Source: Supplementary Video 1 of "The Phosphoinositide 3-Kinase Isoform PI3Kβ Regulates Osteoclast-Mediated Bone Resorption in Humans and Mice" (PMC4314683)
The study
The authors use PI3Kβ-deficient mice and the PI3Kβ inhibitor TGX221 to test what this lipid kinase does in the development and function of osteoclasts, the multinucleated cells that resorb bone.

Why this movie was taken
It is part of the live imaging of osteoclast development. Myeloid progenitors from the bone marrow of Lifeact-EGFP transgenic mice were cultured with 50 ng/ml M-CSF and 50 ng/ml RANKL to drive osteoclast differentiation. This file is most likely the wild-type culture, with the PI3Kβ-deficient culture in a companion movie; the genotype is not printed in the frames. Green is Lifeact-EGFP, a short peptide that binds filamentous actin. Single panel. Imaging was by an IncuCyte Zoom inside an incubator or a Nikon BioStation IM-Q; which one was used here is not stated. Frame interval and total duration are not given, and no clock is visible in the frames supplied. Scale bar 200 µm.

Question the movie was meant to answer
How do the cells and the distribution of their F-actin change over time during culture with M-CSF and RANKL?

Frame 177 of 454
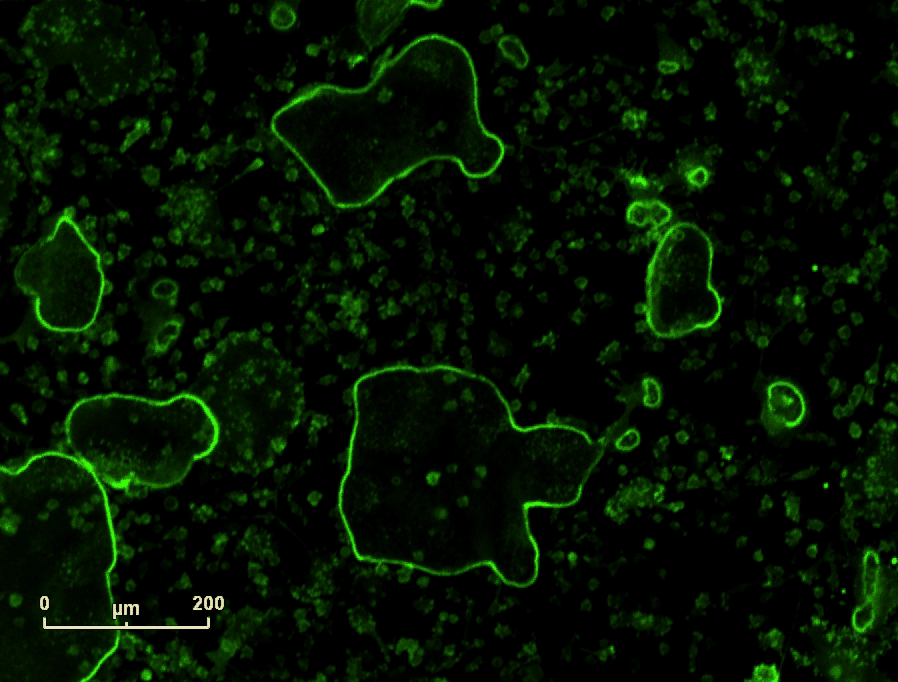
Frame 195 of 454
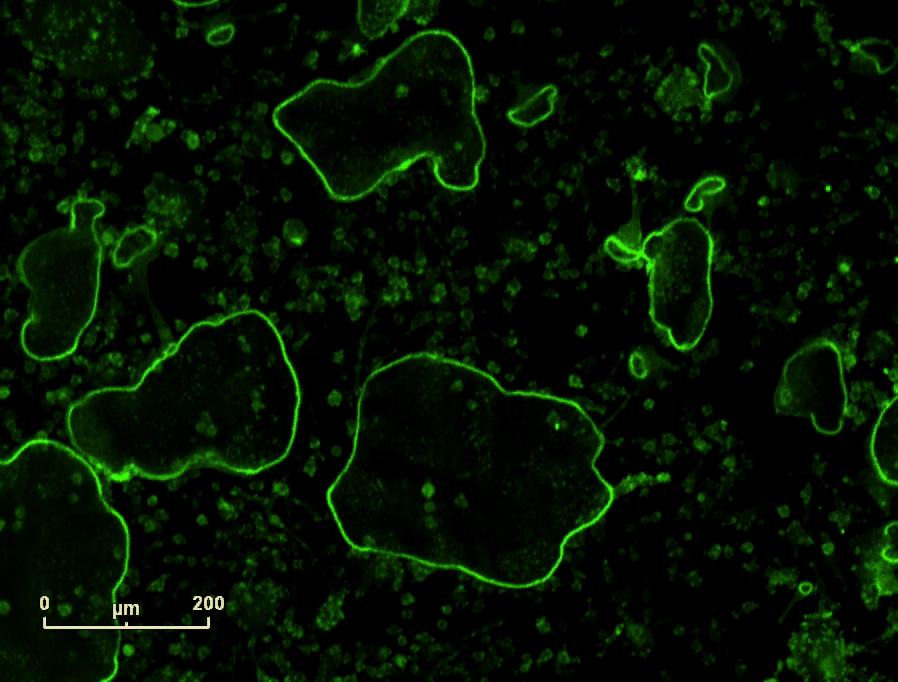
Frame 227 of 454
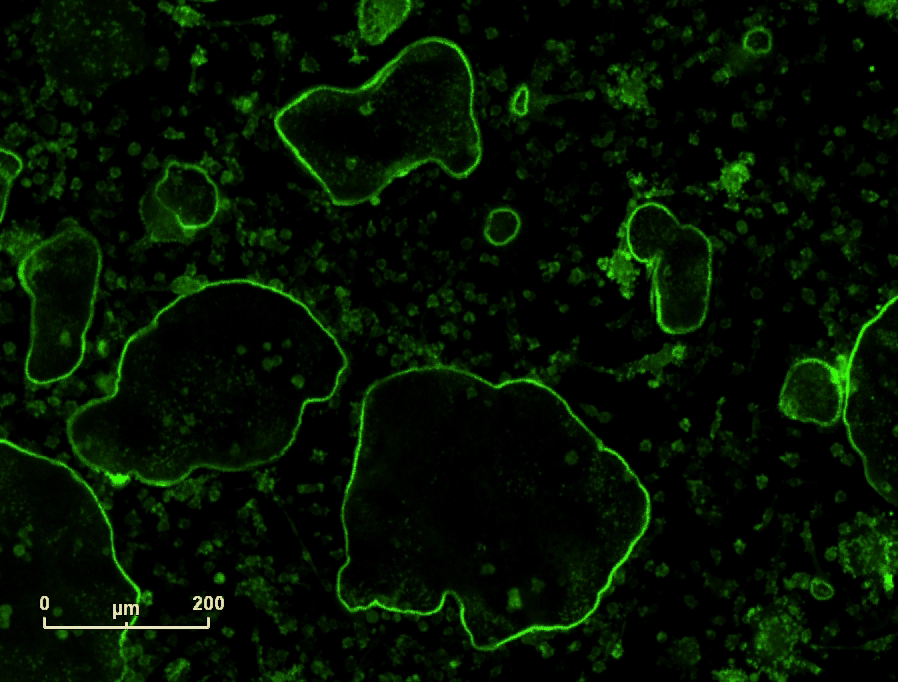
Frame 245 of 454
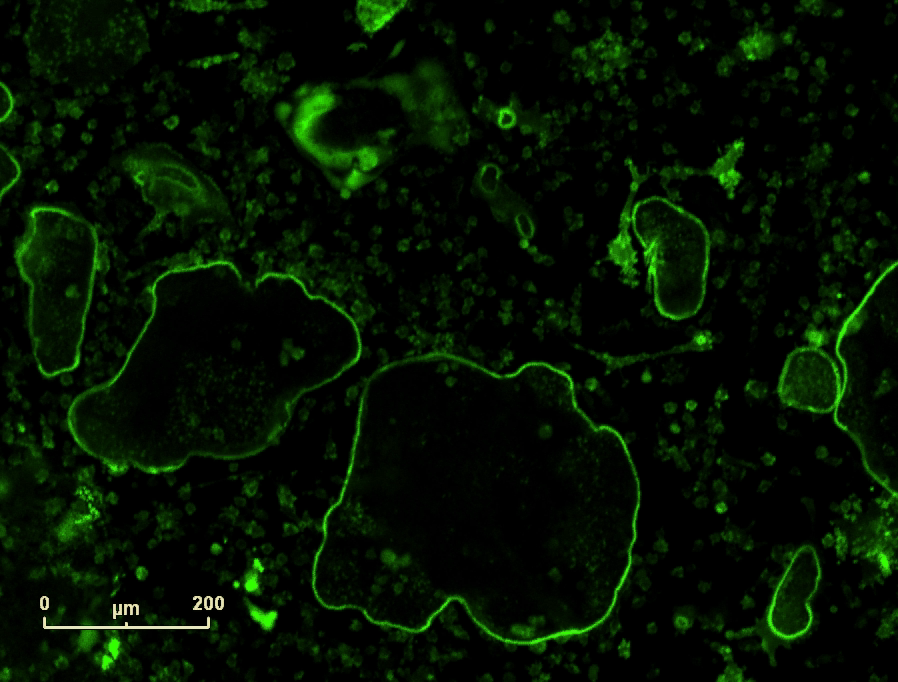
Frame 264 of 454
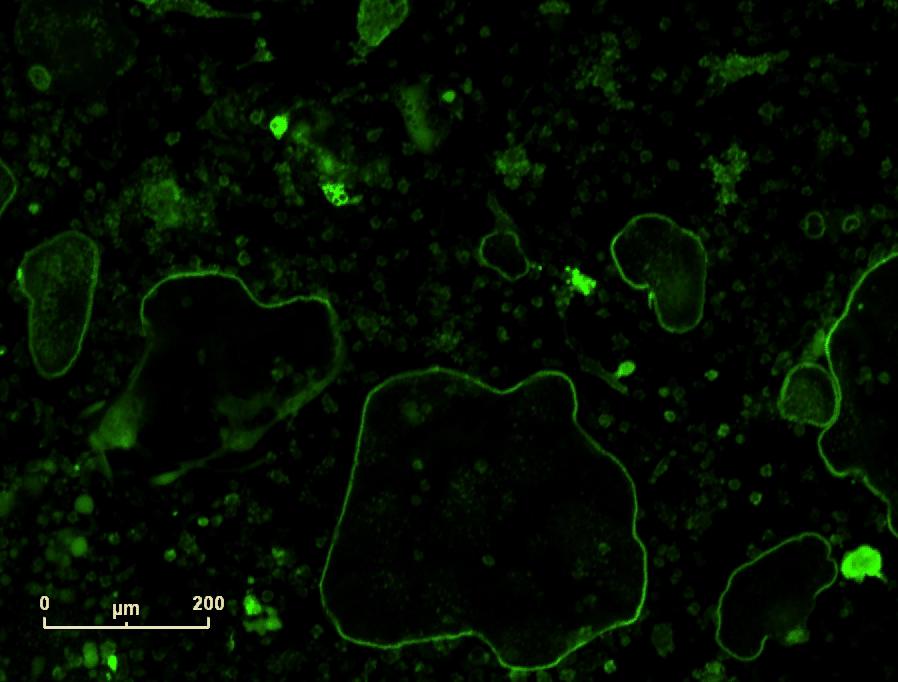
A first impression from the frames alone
Interior F-actin haze and puncta may mark where a belted cell will later fail. Seen: the upper osteoclast has a mostly dark interior, but granular F-actin builds inside its right end around frames 198-227, and that end thickens and retracts first at 239-245. The oval cell shows granular signal in its lower interior at about 239-247, and its lower margin fails first by 264. In both, the opposite belt stays sharp. Inference: return of interior podosomes, or inward dispersal of the belt, could be an early local stage of adhesion failure rather than a result of whole-cell rounding. The notes describe one-ended collapse but no local warning sign before it.

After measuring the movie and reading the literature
Interior actin speckles: no consistent warning before collapse
Actin speckles do appear inside ringed bone-resorbing cells before they collapse, but in the four cells that could be measured they were relatively strong where collapse began in two and weak in the other two, so they gave no consistent warning of where the cell would fail.

The first reader proposed that granular F-actin returning to the dark interior of a ringed osteoclast marks the part that will let go first. The signal is real. A consistent link to the failure site was not found, in a test limited to four cells of one movie and without adhesion, membrane or depth information.

In the upper cell the lower-right corner brightened from 10 to about 19 grey levels by frames 214-219, then fell to 10.9 by frame 238. Failure began at 239 at the upper-right apex; the lower-right belt was still sharp at 240. The still frames merged two corners. Near the belt at the apex, puncta fell from 1.27 to 0.73 of the cell median over the last 50 frames. In the reader's favour, the wider upper-right quadrant did brighten before failure, though it had been nearly as bright at 190-195.

In the oval cell a puncta patch was present from at least frame 215. The lower margin beside it failed at 259. Here puncta at the site rose to about twice the median, which fits the reader's idea, but the brightest haze lay elsewhere and the belt there had been faint for 50 frames.

Four collapsing cells had complete outlines. Over the last 50 frames, puncta ranked high at the failure site in two (oval 0.88, giant 0.92) and low in two (upper 0.29, kidney 0.04). The mean, 0.53, is what chance gives (p=0.38); haze gave 0.55 (p=0.32). The brightest sector was within one sector of the site in 4 of 20 windows for puncta and 3 of 20 for haze, against 2.5 by chance. Toward collapse the site's puncta ratio rose in two cells (oval, kidney) and fell in two. Other depths and failure frames kept the split. Four cells cannot exclude a weak effect, or one confined to large cells. A faint belt preceded failure in one of four.

For comparison, one vehicle-treated cell carried interior puncta to the end of its movie without collapsing. No other movie viewed shows a belted cell collapse, so the test could not be repeated. TGX221 broadens the belt inward, which looks different.

The likeliest reading is ordinary turnover of interior podosomes; this is inference. Known work describes rings that lose inner podosomes as they expand and often fragment on glass. The source paper says rings persist until apoptosis and its figures do not address interior actin or collapse.

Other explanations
1) Interior signal is a local early stage of failure (first reader), about 15%. For: oval and giant ranks, the rise in oval and kidney, the upper cell's deep quadrant. Against: upper and kidney near-belt ranks of 0.04-0.29, falling ratios in upper and giant, joint p 0.32-0.57.
2) Local fading of the belt is the precursor, about 5% as a general rule. For: oval only, 1 of 4 (rank 0.00-0.12). Against: upper and giant failed where the belt ranked 0.67-0.88; kidney 0.21-0.46; mean 0.45-0.52.
3) Haze is local thickness or focus, about 10% as the main explanation. It probably contributes to the smooth haze in the kidney cell at 254-271 and the oval's left tip, including kidney's late rise; it does not suit the discrete puncta. Untested without z or a membrane label.
4) Inward dispersal of the belt, below 5% here. After TGX221 the belt broadens into a wide band, but in the upper and oval cells puncta are present while most of the belt is narrow.
5) Mononuclear cells above or below explain the larger round blobs, which were masked, not the fine puncta.

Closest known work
Nearest: PMC3230604 (passages opened): sealing zones expand by forming podosomes at the outer edge and losing inner ones, and on uniform vitronectin glass are unstable and often fragmented (about 60%). Same: podosomes inside the ring, ring instability on an artificial surface. Differs: no comparison of interior signal with the site of collapse. Left as new: only that comparison, and here it came out without a consistent link.
PMC1779809 (passages opened): scattered podosomes, clusters, rings, belt; no collapse.
PMC5070766 (passages opened): podosome half-life 2-4 min and PSTPIP1-linked disassembly; no site prediction.
PMC8639228 (passages opened): Lifeact belt stability and podosome lifespan in Tubb6 knockout; shorter times, no death.
PMC3349023 (passages opened): live osteoclast fission, rounding and partial detachment; different event.
PMC7938889 (search result only): osteomorph recycling.

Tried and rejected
A check returned nothing. Checks had a bad oval outline; oval numbers come from checks. Two cells cut off by the frame (lower-left, far right) were viewed but not measured because the failure site may lie out of view. The failure site was set by computer, but choice of cells and failure frames was by eye and not blinded. Using frame 272 or 273 as the giant cell's failure frame changed its puncta rank (-30 to -11) from 0.79 to 0.62; its last 'intact' frame, 271, may already include onset, which favours the first reader. Video 4's frame check failed for memory. Belt fading as a general predictor: tested, rejected.

